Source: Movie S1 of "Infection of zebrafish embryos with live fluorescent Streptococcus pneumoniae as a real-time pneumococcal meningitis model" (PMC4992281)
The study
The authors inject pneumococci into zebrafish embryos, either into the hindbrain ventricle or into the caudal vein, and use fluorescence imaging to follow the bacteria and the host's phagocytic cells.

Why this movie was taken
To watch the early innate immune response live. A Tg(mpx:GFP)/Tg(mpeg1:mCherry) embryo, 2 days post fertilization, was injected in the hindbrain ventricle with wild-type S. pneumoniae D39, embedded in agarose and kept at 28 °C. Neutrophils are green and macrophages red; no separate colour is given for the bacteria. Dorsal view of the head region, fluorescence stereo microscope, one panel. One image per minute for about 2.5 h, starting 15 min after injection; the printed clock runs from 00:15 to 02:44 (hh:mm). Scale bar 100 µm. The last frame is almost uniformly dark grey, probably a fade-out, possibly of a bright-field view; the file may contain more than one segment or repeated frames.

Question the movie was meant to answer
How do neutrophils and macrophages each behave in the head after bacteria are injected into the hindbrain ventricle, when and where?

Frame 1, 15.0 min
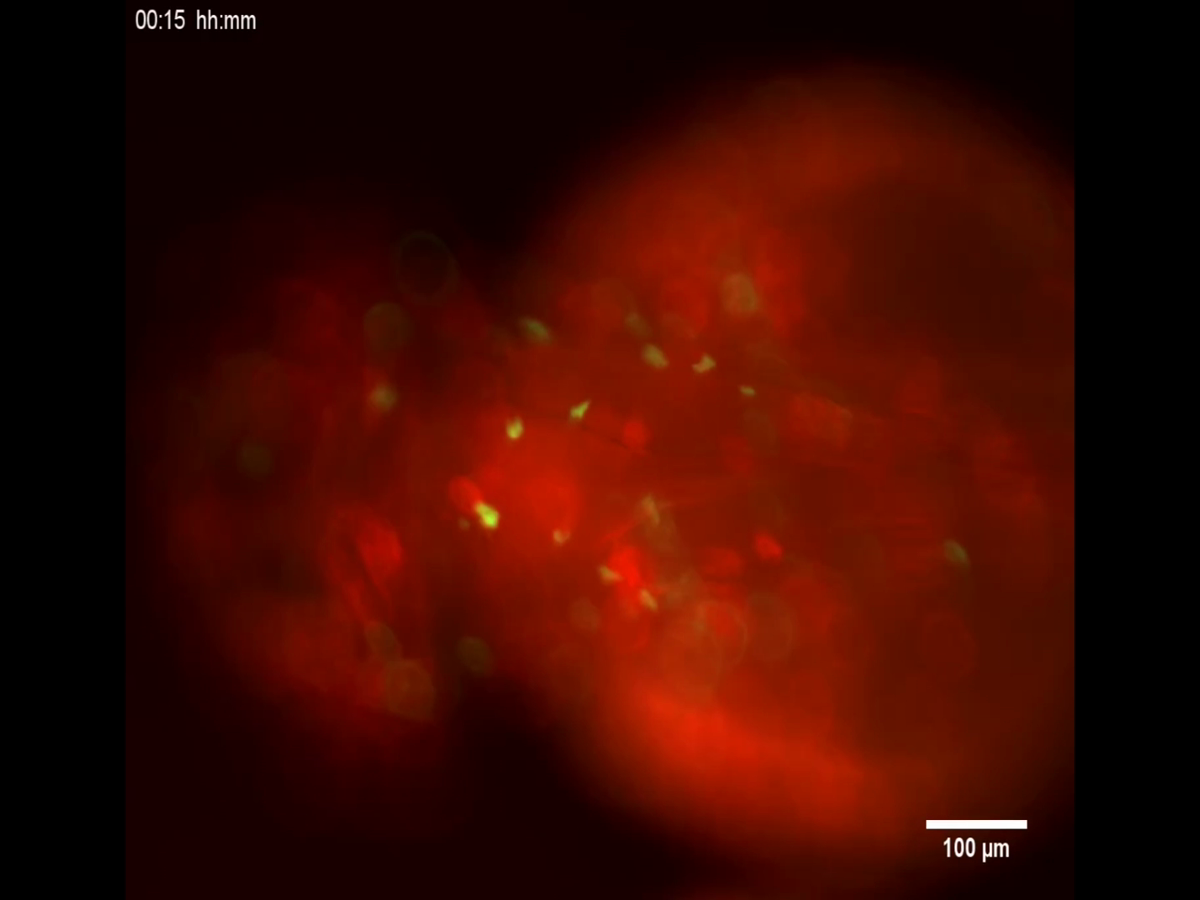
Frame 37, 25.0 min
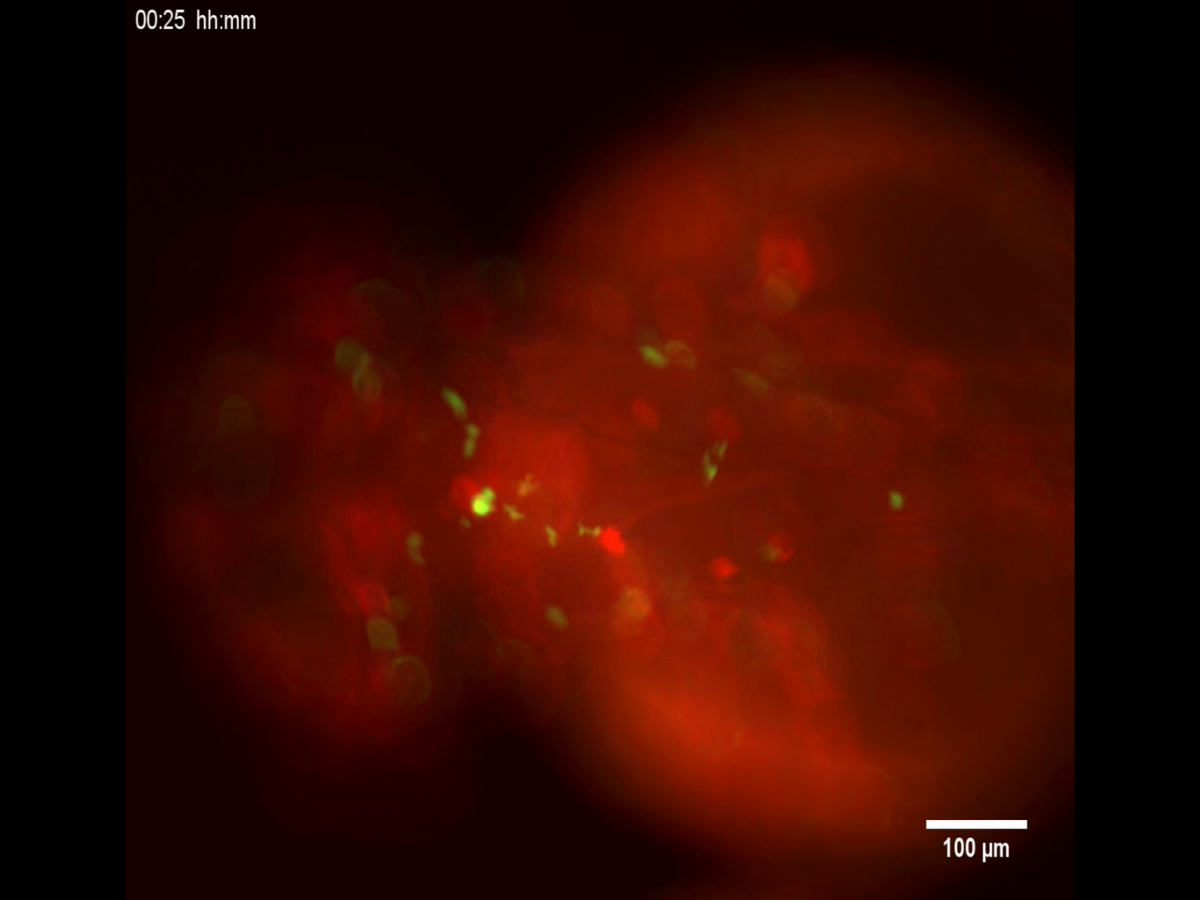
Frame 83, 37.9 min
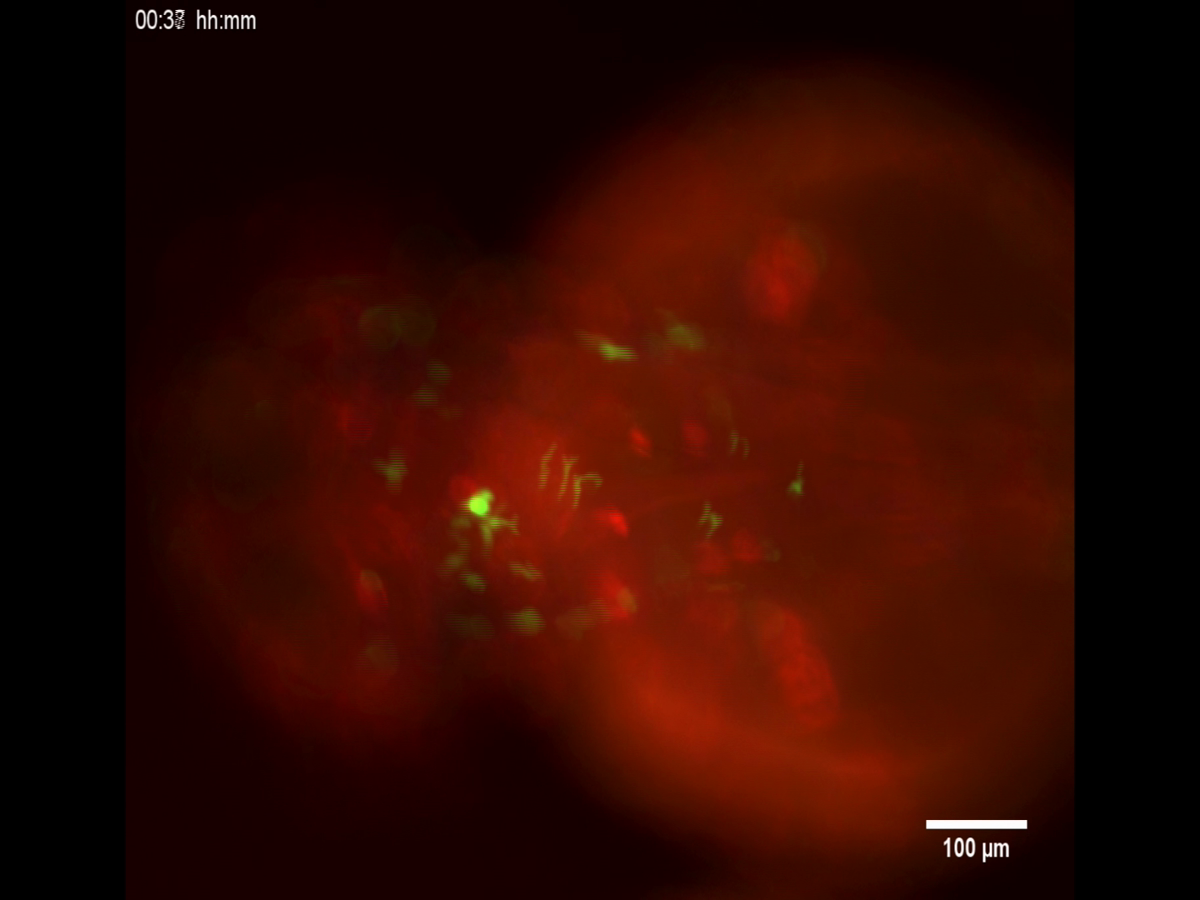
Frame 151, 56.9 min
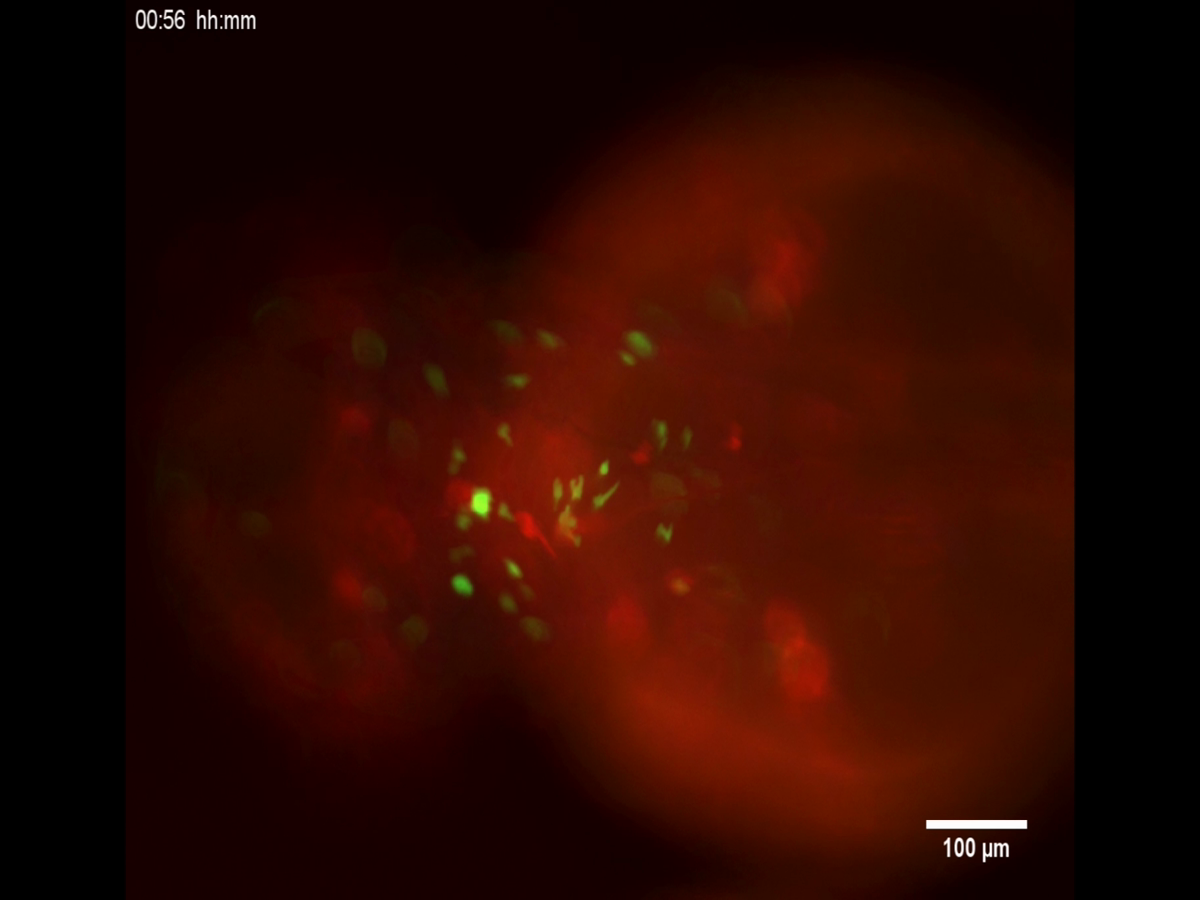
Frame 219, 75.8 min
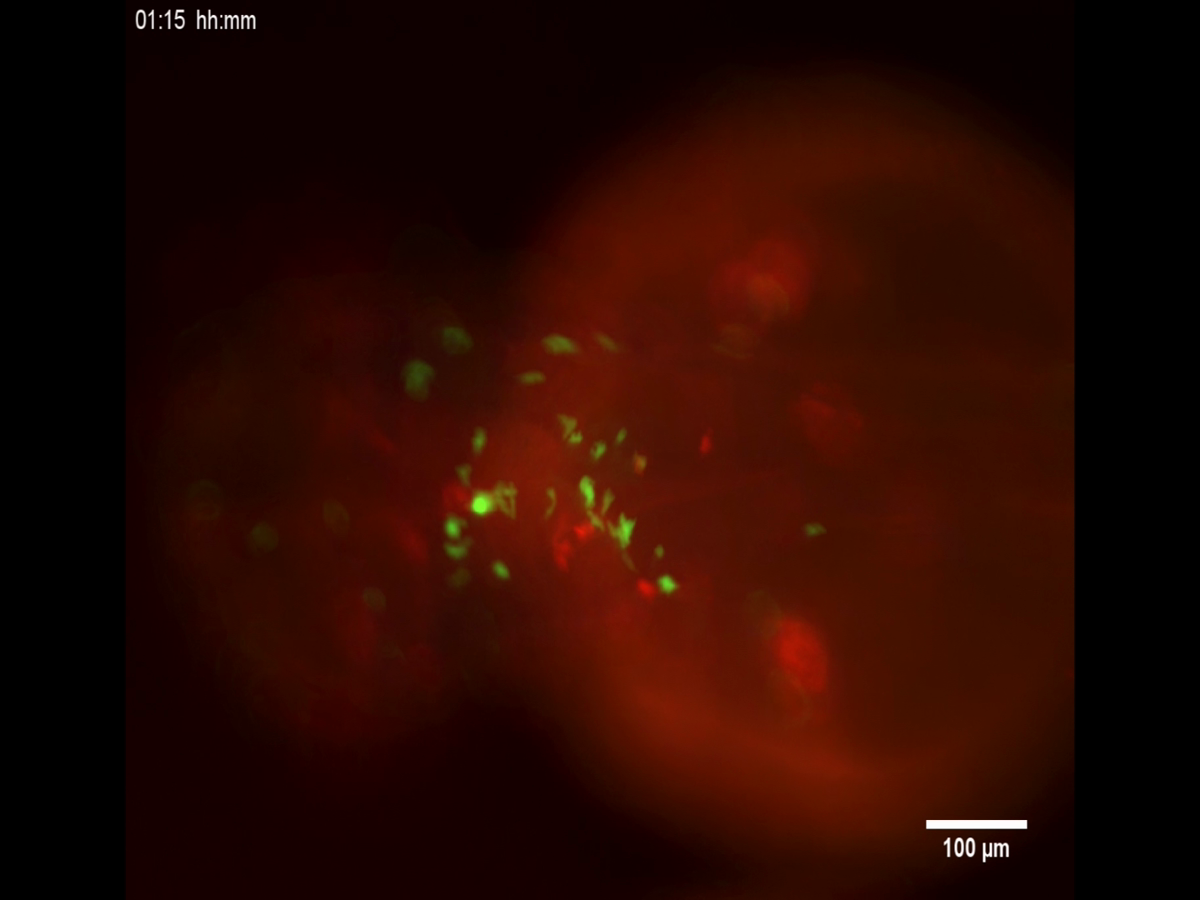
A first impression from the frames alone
A neutrophil signal beside a nearly stationary macrophage is anchored for the whole recording, yet the crowd forms behind it. The brightest neutrophil signal sits beside the same macrophage position from 15 to 163 min. It gains neighbours around 22-45 min and appears lobed at several times. At 138 min a thin wavy neutrophil lies between it and the crowd. A pioneer-neutrophil model predicts that the main swarm grows around such an arrested cell. Here the largest accumulation builds roughly 100 µm tailward instead. The site could mark the needle entry, trapped bacteria, or a local macrophage that holds neutrophils without amplifying recruitment. This would separate a retention cue from a recruitment cue. Persistence of the signal is clear; persistence of the same cells is not.

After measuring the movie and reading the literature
Small neutrophil clump persists ahead of main crowd
In one fish embryo injected with bacteria, a small bright clump that looks like several neutrophils stayed at one spot near the midline for two and a half hours, while the main neutrophil crowd gathered about 0.1 mm behind it.

What cannot be tested comes first. Nothing in this movie or paper shows why the neutrophils stay where they do: bacteria are not coloured, the needle entry is not recorded, cells cannot be followed through a clipped core, and there is one infected fish.

What is seen is one green site near the front midline of the hindbrain roof. It carries signal at 112 of 112 clean time points and is the brightest point in the field at 109. It shifts by some 15-18 µm before 22 min, then holds to about 3 µm. The densest other gathering lies more than 75 µm away at 107 of 112 time points and grows from three or four detected cells to about 18. So the observation of a fixed site ahead of the crowd stands.

Two parts of the description change. The site is probably a clump: its signal exceeds three times that of a typical object at every time point, and at 106-113 min the core opens into at least three bodies, one of which leaves. That split is one event. Sixteen episodes of extension toward neighbours begin and end, but in a wide-field view these may be contacts or overlaps. Turnover is likely, not shown. Nor is the macrophage a fixed partner: the red-green gap exceeds 20 µm at 1 of 36 time points before 75 min and 50 of 50 after 110 min. A second red body at 81-87 min means replacement is possible, and a drift check of the head failed its control.

The site is not without recruitment. Its surroundings fill four-fold by 60-90 min and empty after 105-120 min, as the crowd matures. It resembles a minor early cluster. Against its being special, a second spot inside the crowd is nearly as constant late on, and the one PBS fish keeps a small neutrophil pair together elsewhere.

That PBS fish lacks a comparable midline clump and has midline macrophages without lasting green partners, which argues weakly against wound and macrophage explanations.

The paper pictures the site in five of five panels of Fig. 8b, with its blur in 8c, but describes only overall accumulation. Figs. S1 and S2 do not test it. The nearest work describes pioneer-centred and transient neutrophil clusters in zebrafish (PMC8298094); stable phagocyte clusters are known after hindbrain injection of fungus (PMC4631785). What remains is a crowd that forms away from the earliest fixed clump, in one animal. It is a modest new case of a known kind.

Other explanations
(a) Needle wound, about 20%. For: early onset, superficial midline place. Against: the arrow in Fig. 1a points to the rear of the ventricle (a schematic); 1 of 1 PBS fish has no comparable midline clump. Entry points may differ; the paper passages read do not give them.

(b) Macrophage-anchored retention, about 10%. For: red and green lie within 20 µm at 35 of 36 time points before 75 min. Against: gap over 20 µm at 50 of 50 after 110 min while the green stays; midline macrophages in the 1 PBS fish have no lasting green partner. A macrophage could still have started the clump.

(c) Pioneer or dying neutrophil nucleating a swarm, about 12%; may coexist with the best reading. For: rounded, bright, immobile, early, with neighbours until about 110 min. Against: the largest crowd is not around it (107 of 112); no debris resolvable.

(d) Fixed autofluorescence or hot pixel, under 3%. Against: moves between 15 and 22 min, deforms, splits.

(e) Ordinary resting neutrophils, about 5%. For: the PBS fish keeps a green pair within very roughly 25 µm (by eye) in the 45, 75 and 105 mpi panels, with green cells still there at 135 mpi, further caudal. So small lasting groups are not unique to infection. Against: that pair is smaller.

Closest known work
NEAREST: PMC8298094 (opened in part): zebrafish mpx:GFP, tail wounds, and S. aureus in the ear. Swarms form around a rounded, immobile pioneer; transient (<1 h) and persistent clusters are described. Same: early, rounded, immobile GFP focus with neighbours. Differs: here the largest crowd is about 100 µm from the focus. That separation, in one fish, is all that is left as new.

PMC4631785 (opened in part): hindbrain ventricle injection of Mucor in mpeg1/mpx:GFP fish; stable-looking phagocyte clusters around viable spores; the authors cannot exclude anchored movement. Same: site, reporters, clusters. Differs: fungus, and both cell types cluster.

PMC7372224 (opened in part): neutrophil clusters start on contact with necrotic tissue or other clustering neutrophils. Differs: wounds.

PMC4992281 (opened): source paper; pictures the clump without describing it.

PMC10184671 (opened in part): Shigella in the hindbrain ventricle; neutrophil counts, no clump passage seen.

PMC6684839 (title and abstract opening only): CXCL12/CXCR4 retains neutrophils, so retention as a separate idea is already in print.

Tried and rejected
- Hot pixel or fixed feature: rejected (early shift, deformation, split).
- One ordinary neutrophil: unlikely (over 3 times median signal at 112 of 112), but one very bright cell plus visitors is not strictly excluded before the split.
- Fixed macrophage partner: weakened (gap over 20 µm at 50 of 50 after 110 min).
- Site without neighbours: rejected for the first 105 min or so.
- Drift: zero in the lower yolk-edge window with a passed control; upper and trunk windows noisy (up to 10 px per step, correlation 0.35-0.66); the head window failed its control. Red-patch landmarks were inconclusive. A first drift script crashed.
- True joining versus overlap in depth: not separable in this wide-field movie.
- Bright-field mapping: near the midline behind the tectum, too coarse to name a structure.

